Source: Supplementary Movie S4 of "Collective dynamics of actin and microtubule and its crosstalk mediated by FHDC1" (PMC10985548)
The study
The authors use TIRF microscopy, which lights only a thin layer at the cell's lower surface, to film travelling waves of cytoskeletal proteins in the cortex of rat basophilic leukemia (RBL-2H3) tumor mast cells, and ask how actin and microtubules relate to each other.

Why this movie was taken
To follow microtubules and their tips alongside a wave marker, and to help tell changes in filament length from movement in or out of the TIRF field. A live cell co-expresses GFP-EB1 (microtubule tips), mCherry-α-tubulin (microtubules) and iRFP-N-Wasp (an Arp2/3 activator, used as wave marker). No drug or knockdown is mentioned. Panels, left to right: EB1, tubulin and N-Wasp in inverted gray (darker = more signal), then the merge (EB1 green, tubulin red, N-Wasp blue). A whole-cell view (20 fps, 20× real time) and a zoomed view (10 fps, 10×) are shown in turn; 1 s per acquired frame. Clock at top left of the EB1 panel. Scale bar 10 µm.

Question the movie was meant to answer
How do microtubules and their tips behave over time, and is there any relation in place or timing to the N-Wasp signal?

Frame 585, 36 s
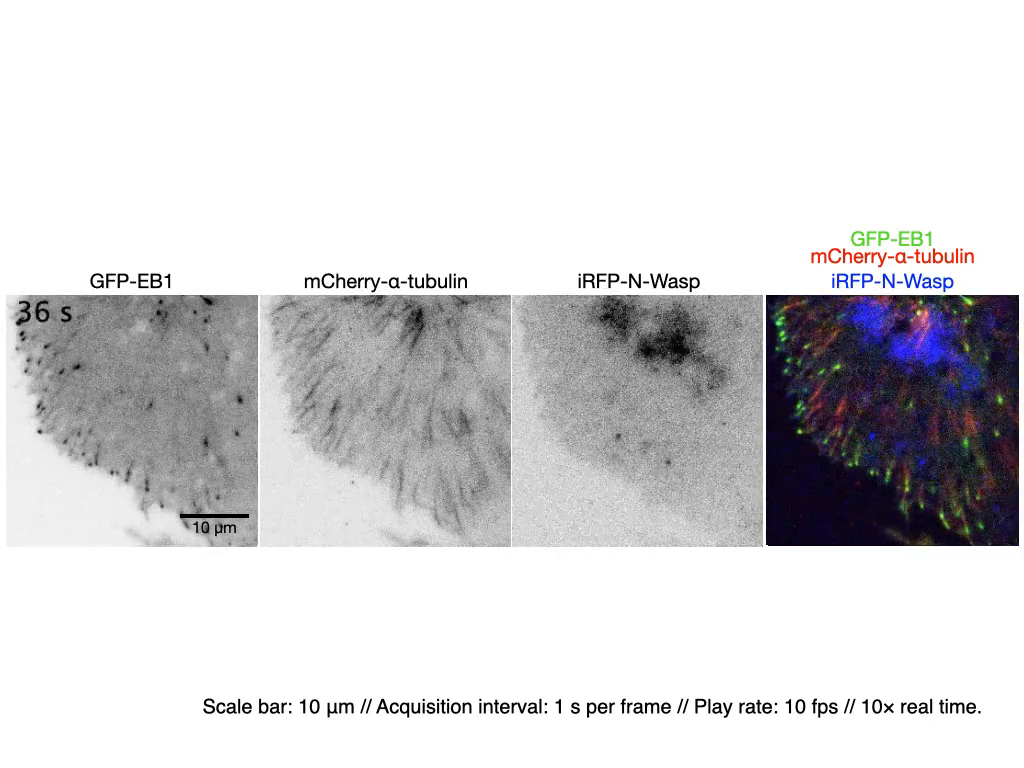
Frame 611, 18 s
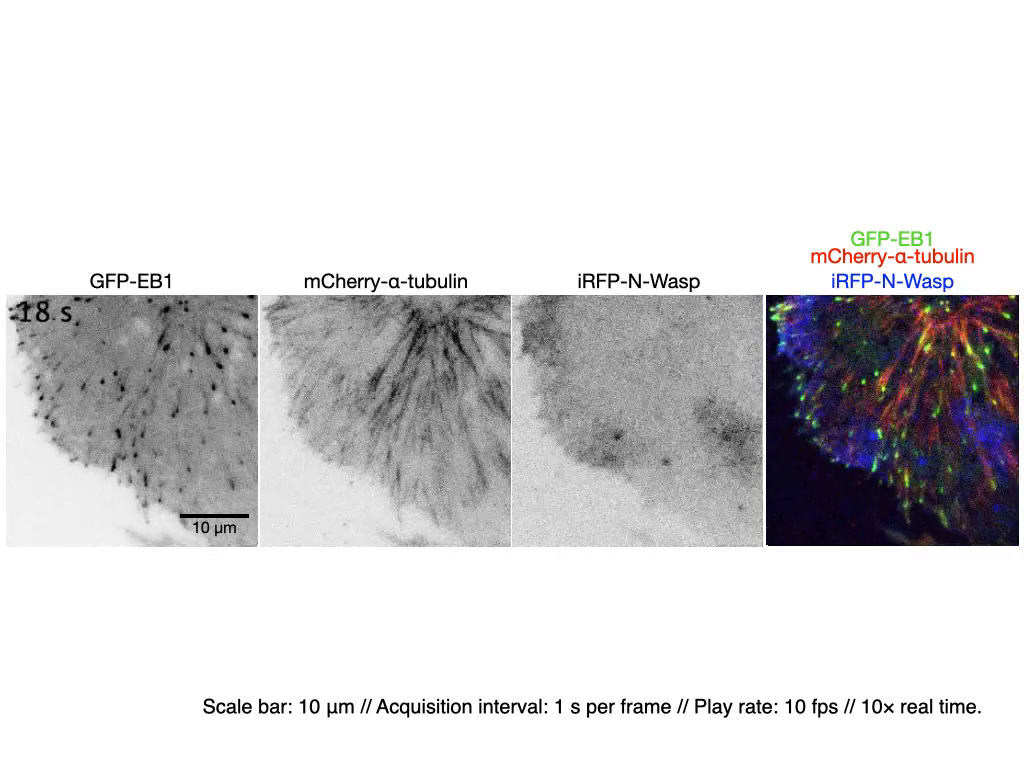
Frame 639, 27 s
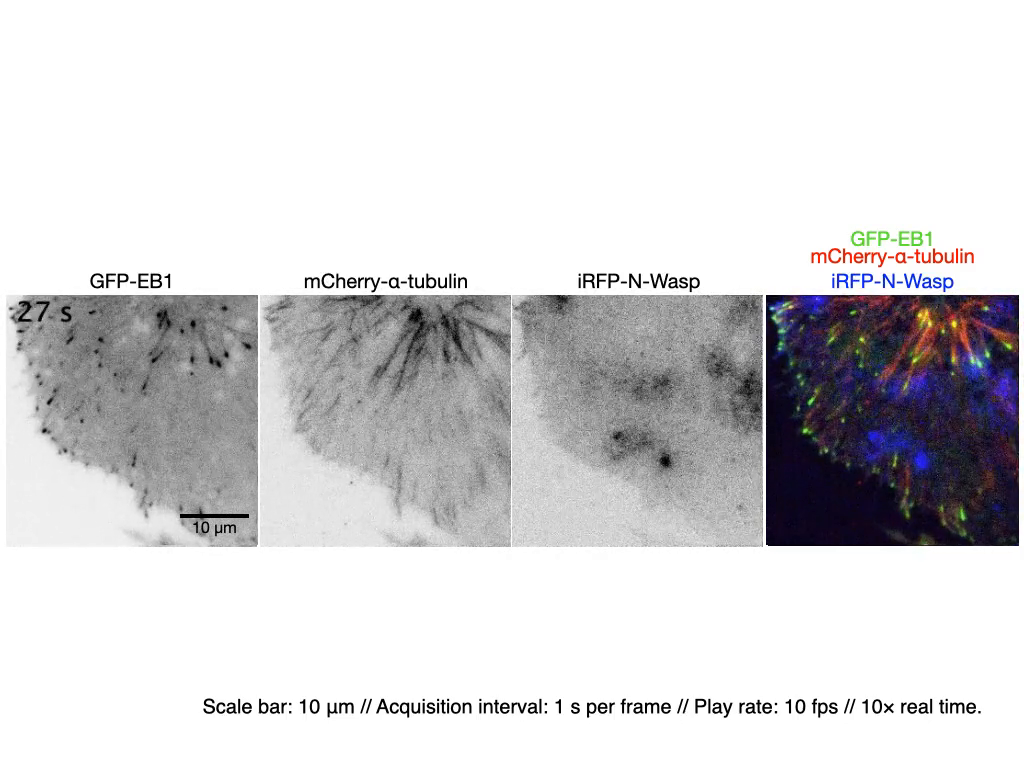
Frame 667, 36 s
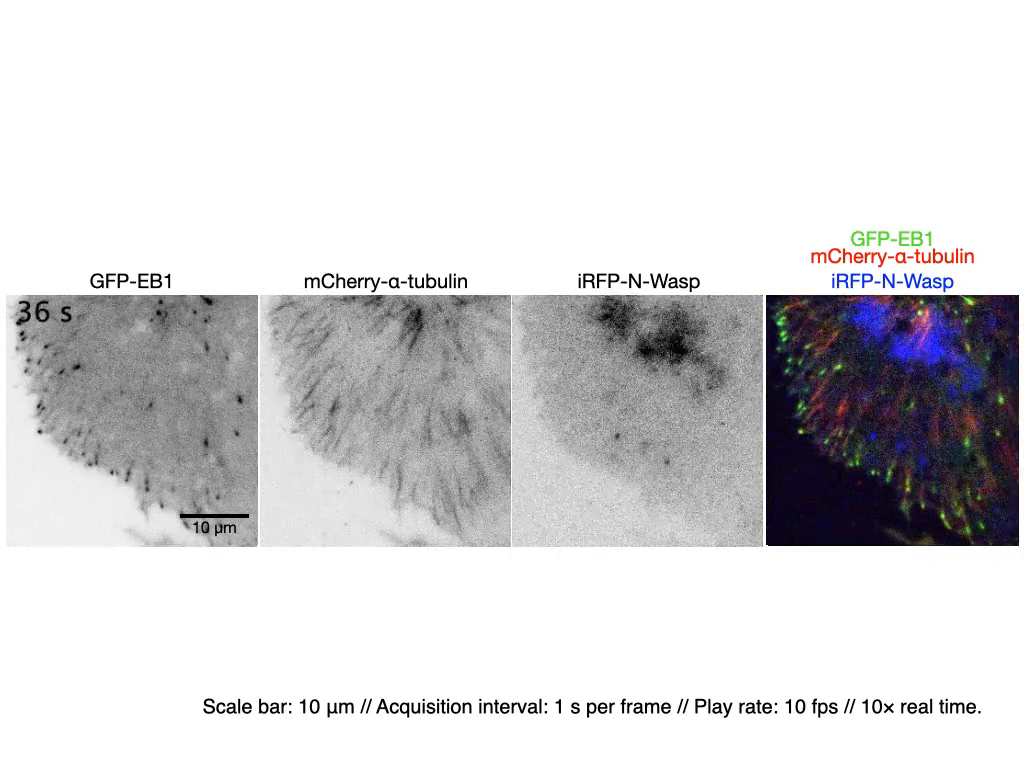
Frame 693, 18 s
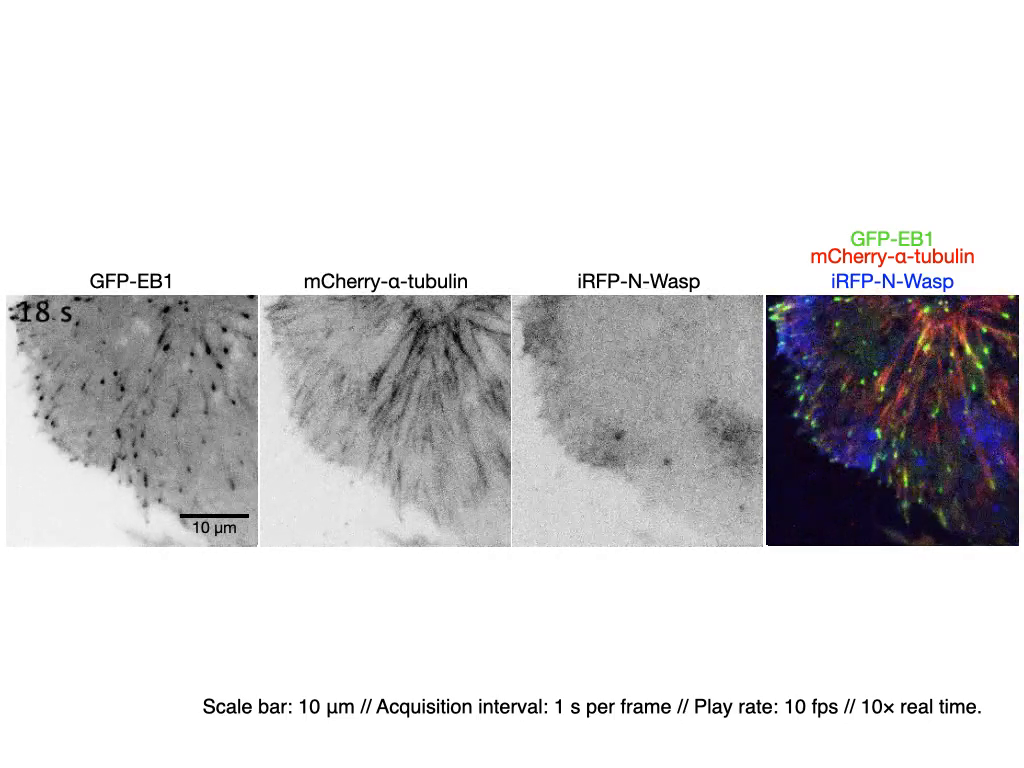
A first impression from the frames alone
Aster microtubules seem to leave the TIRF layer while their plus ends are still growing toward the wave. Seen: several arms end in EB1 comets at or within the edge of the arriving N-Wasp. The comets that can be followed move outward at about 0.2-0.3 µm/s until they dim at 29-32 s, and tubulin behind them is already fading. The arms then retreat to a stub by 36 s. Established: EB1 leaves a plus end at catastrophe, and the lattice is then lost from the tip inward. Inference: lattice dimming behind a growing tip points to lifting off the membrane, not shrinkage, for at least these filaments. It would make the apparent microtubule wave largely a change in height. Overlapping filaments and unseen later shrinkage keep this moderate.

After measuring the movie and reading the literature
Microtubules may lift, not shrink, in waves
In one mast cell, when a wave of the actin activator N-Wasp makes microtubules vanish from view at the cell's underside, some of their growing tips keep moving outward while the filament behind them fades, which fits filaments rising out of the thin lit layer at least as well as the shrinkage the paper claims, but height itself was not measured.

Mast cells carry fast waves of actin regulators on the membrane facing the glass. Where N-Wasp arrives, microtubules vanish from the TIRF layer. They may shorten, or they may move up. The source paper used this movie, with the growing-end marker EB1, to say that they shorten.

What could not be tested comes first. No height was recorded. Arms are bundles. A comet that moves outward and then disappears is also what a tip does before it starts to shrink, and outward endings are as common away from the wave (82% of 1257 tracks) as in it (86% of 274). Outward motion alone therefore decides nothing.

What is seen, in one cell: of 171 strong comets in the zoom, 111 move outward and none inward. Of 30 moving comets reached by N-Wasp, 8 had lost half or more of the tubulin signal behind them while still tracked; 22 had not. The clearest, ending at (101,133), still advanced at 29 s with the lattice behind it down from about 70 to 26. The tubulin edge ran inward at 0.7-1.0 um/s with the front. Afterwards, 14 of 19 outer segments brightened nearly at once along their length, against one slower than 2.5 s/um; tip growth would need 3.3-5. They returned while the aster centre had just cleared.

From this I infer that some filaments leave the lit layer without shrinking, at about 60%. A growing tip's own filament is not shortening, and lengthwise return is too fast for regrowth.

Measurements against: EB1 had fallen more than tubulin when tracks ended (0.32 against 0.65); comets slowed from 0.23 to 0.18 um/s; on return EB1 led tubulin by about 1.3 s, as regrowing tips would; return was measured in outer segments, not the arms; EB1 is clipped in the display. A mixture, in which most members of a bundle shrink and a few keep growing, fits the comets as well.

The cause is untested. These cells show membrane height waves of roughly 140 nm (PMC5762918). Here EB1 background falls only about 8%, which hints that filaments move away from the membrane.

The paper names exit from the TIRF field and rejects it. Its Fig. 7J shows the main comet moving outward until it fades, so the EB1 control does not settle the matter. I found no other report of this, in a limited search. Video3 repeats only the tubulin loss. Two-angle TIRF, or TIRF with widefield, would decide it.

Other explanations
1. Shrinkage from the tips (the paper's reading), about 17% as the main cause. For: tubulin edge moves inward, EB1 is lost, comets dim faster than lattice at track end, outward endings are expected before catastrophe, EB1 leads tubulin on return. Against: 8 of 30 comets still tracked with half the lattice signal gone; 14 of 19 segments return at once; edge retreat 0.7-1.0 um/s is faster than usual shrinkage (from general knowledge, weak).
2. Mixture: most filaments in a bundle shrink and a few keep growing and carry the comets, about 15%. Fits the comet data as well as lifting does. Against: return of outer segments. Not excluded.
3. Whole membrane lifts (about 140 nm, lagging F-BAR by seconds, PMC5762918): also a height effect. For: tubulin minimum at +5 to +7 s. Against as sole cause: EB1 background falls about 8%. May contribute.
4. Severing into fragments that keep comets, about 3%. Against: smooth dimming along the arm.
5. Artefact, about 5%. Bleaching and drift rejected (signals recover; panels registered). Display clipping of EB1 and track linking are real weaknesses.

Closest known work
PMC10985548 (source; passages and Fig. 7 opened): nearest. Same cell and event; concludes depolymerization.
PMC5762918 (opened, passages): same cell type; ventral membrane height oscillates up to about 140 nm (a rough estimate) with the waves, lagging F-BAR by seconds. The passages concern membrane, not microtubules or EB1.
PMC11378572 (search abstract only): Arp2/3 and formins in mast-cell waves.
PMC3423385 (search abstract only): microtubule displacement in the TIRF layer of adipocytes after insulin.
Left as new: growing comets that persist with fading lattice at the wave, and near-synchronous return of outer segments, which question the paper's use of EB1 to exclude exit from the TIRF layer. Nine searches found no such report; they cover only titles and abstracts of open papers, so absence is weak.

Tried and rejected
Low-threshold detection replaced by strong comets. 'Lattice dims strictly before EB1' not used: EB1 display is clipped, and at track end EB1 had fallen more than tubulin (0.32 vs 0.65). Outward motion at track end, used as main evidence in my first version, is withdrawn as a discriminating test: it also precedes catastrophe and is as common away from N-Wasp (82% of 1257) as in it (86% of 274). The 127 spanning tracks were preselected as outward and lack a shuffled control. Dip-and-recover EB1: 9 of 71 long tracks, only about 2 with a clear N-Wasp peak at the dip, possible linking errors. Return slopes: 9 of 19 negative, 5 of 19 at or above 1 s/um, one 6.3 s/um; short smoothed segments, all in the outer zone. Aster centre was set by hand. The claim that the whole microtubule wave is mainly a height change was narrowed to some filaments in one cell.

